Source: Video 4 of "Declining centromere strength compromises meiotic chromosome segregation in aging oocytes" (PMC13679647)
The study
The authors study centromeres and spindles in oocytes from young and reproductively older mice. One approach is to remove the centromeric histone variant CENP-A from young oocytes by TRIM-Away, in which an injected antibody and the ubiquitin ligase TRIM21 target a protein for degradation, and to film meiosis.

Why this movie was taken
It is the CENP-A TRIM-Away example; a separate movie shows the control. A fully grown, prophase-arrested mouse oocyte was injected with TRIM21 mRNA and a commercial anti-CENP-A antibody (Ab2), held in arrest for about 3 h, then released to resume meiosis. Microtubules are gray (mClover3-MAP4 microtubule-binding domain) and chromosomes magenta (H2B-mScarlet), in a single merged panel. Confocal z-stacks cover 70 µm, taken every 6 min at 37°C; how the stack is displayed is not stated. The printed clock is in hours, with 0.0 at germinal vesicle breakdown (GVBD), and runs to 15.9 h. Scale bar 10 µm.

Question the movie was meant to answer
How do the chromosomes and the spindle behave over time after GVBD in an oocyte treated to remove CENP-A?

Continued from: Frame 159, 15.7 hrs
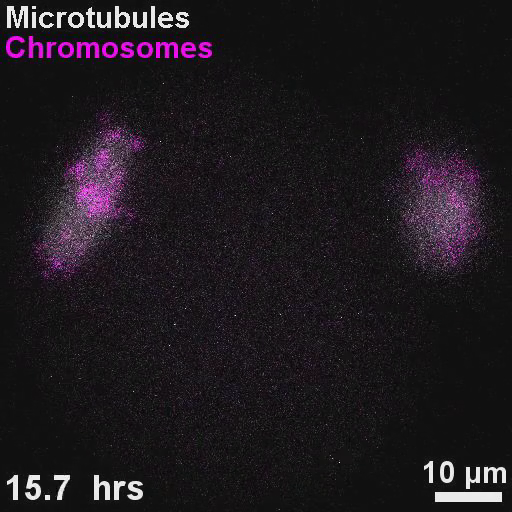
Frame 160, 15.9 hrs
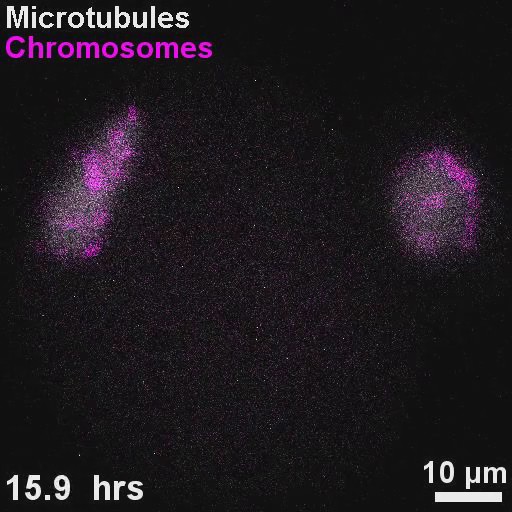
The oocyte ends the movie still in a metaphase II-like state, with its spindle intact and its chromosomes again slipping off-centre. The largest clump, near mid-spindle at 15.7 h, now lies a few micrometres toward one pole, with smaller bodies trailing from it to that tip and a few more near the opposite end. The spindle is still about 25 µm long, but its chromosome-poor half is broader and the crowded half tapers. Tilt could contribute to this. No two sets separate, so this is not anaphase II.

In the polar body, much of the chromatin now curves along the outer edge of a rounded microtubule array, as if held at its surface rather than at an equator.

Across both divisions, this oocyte built microtubule arrays and segregated chromosomes in bulk at anaphase I, but kept no lasting plate. This study's control held compact plates in both meiosis I and meiosis II, so the failure to centre chromosomes is abnormal. That fits kinetochores weakened, though probably not abolished, by CENP-A removal. Without a CENP-A label here, the cause remains inferred.

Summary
A mouse oocyte builds its spindle around chromatin without centrosomes. CENP-A-based kinetochores normally attach the chromosomes and centre them. Here chromatin stayed dispersed in a nucleus-sized space that the MAP4 reporter only filled at about 1.5 h, so the barrier to the cytoplasm seems to have outlasted the clock's zero. Compact chromosomes with microtubules among them followed by 1.9 h. The spindle stretched to 43–45 µm by 3.2 h, splitting the bivalents into two loose groups, then shortened to a broader barrel of about 30 µm by 3.8 h, and the groups merged. Until about 8 h bivalents wandered, often crowding into one half (7.9 h) while the spindle moved and turned. A band formed at 8.3–8.4 h. Anaphase I began at about 8.5 h and was clear by 8.9 h, with the chromosome sets about 24 µm apart. The midzone narrowed and bent, and by 9.8 h each set had its own microtubules, the outer one probably in a polar body. A meiosis II spindle followed and lasted to 15.9 h, its chromosomes repeatedly gathering and dispersing without lasting segregation.

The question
The movie answers this partly. For this oocyte, the behaviour is clear: a spindle forms but transiently overstretches (3.0–3.5 h), bivalents fail to hold a plate (5.2–7.9 h), a brief band precedes bulk segregation (8.3–8.9 h), and meiosis II chromosomes remain uncentred (10–15.9 h). The study's matching control held a compact plate from about 4.6 h until anaphase at 7.4 h and again from 9.3 h to the end, so these are real departures. An oocyte treated with a second anti-CENP-A antibody also left its bivalents scattered at 4.8 h and its meiosis II chromosomes uncentred, which makes an effect of one antibody alone less likely for the alignment failure. Weakened kinetochores would explain it; mouse oocytes lacking Ndc80 likewise show poor alignment, yet still enter an aberrant anaphase I and build bipolar meiosis II spindles (PMC7253481). The movie cannot show how much CENP-A was lost, whether attachments were faulty, or whether segregation was accurate, and each comparison is one oocyte. Before 1.8 h, signals are too weak to judge chromosome behaviour.

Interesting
1. The spindle overstretched to about 45 µm, then shortened to about 30 µm, mostly in 20 minutes (3.5–3.8 h). An oocyte given a fifth of this antibody did the same, reaching 48 µm, and later gathered its chromosomes; two controls and the second-antibody oocyte stayed near 30 µm. So overstretching and lasting misalignment can be separated, and the stretch may be peculiar to this antibody. Kinetochore links may normally restrain sliding, but that is a guess. CENP-A rescue and three-dimensional lengths in many oocytes would test it.

2. Anaphase I began minutes after a band formed with stragglers, yet without delay: about 7 h after the MAP4 reporter entered the nuclear space, as in the control. The checkpoint may be weak, or already satisfied; in mouse meiosis I, rare misaligned bivalents do not block division (PMC3898714). I am fairly confident about the order and timing, not the cause. Imaging Mad2 and securin, and testing whether nocodazole still delays anaphase, would separate these.

3. The probable polar body kept condensed chromosomes on microtubules for about six hours. Persistence is not itself a defect, because the control polar body also keeps a microtubule array about 27 µm across to the end. What differs is stability: the control array barely changes and carries one curved chromosome band, while this one alternates between about 14 and 30 µm long with scattered chromosomes. Tilt may cause part of this; loose chromosome attachment is a guess. Three-dimensional shape and membrane labelling would test it.

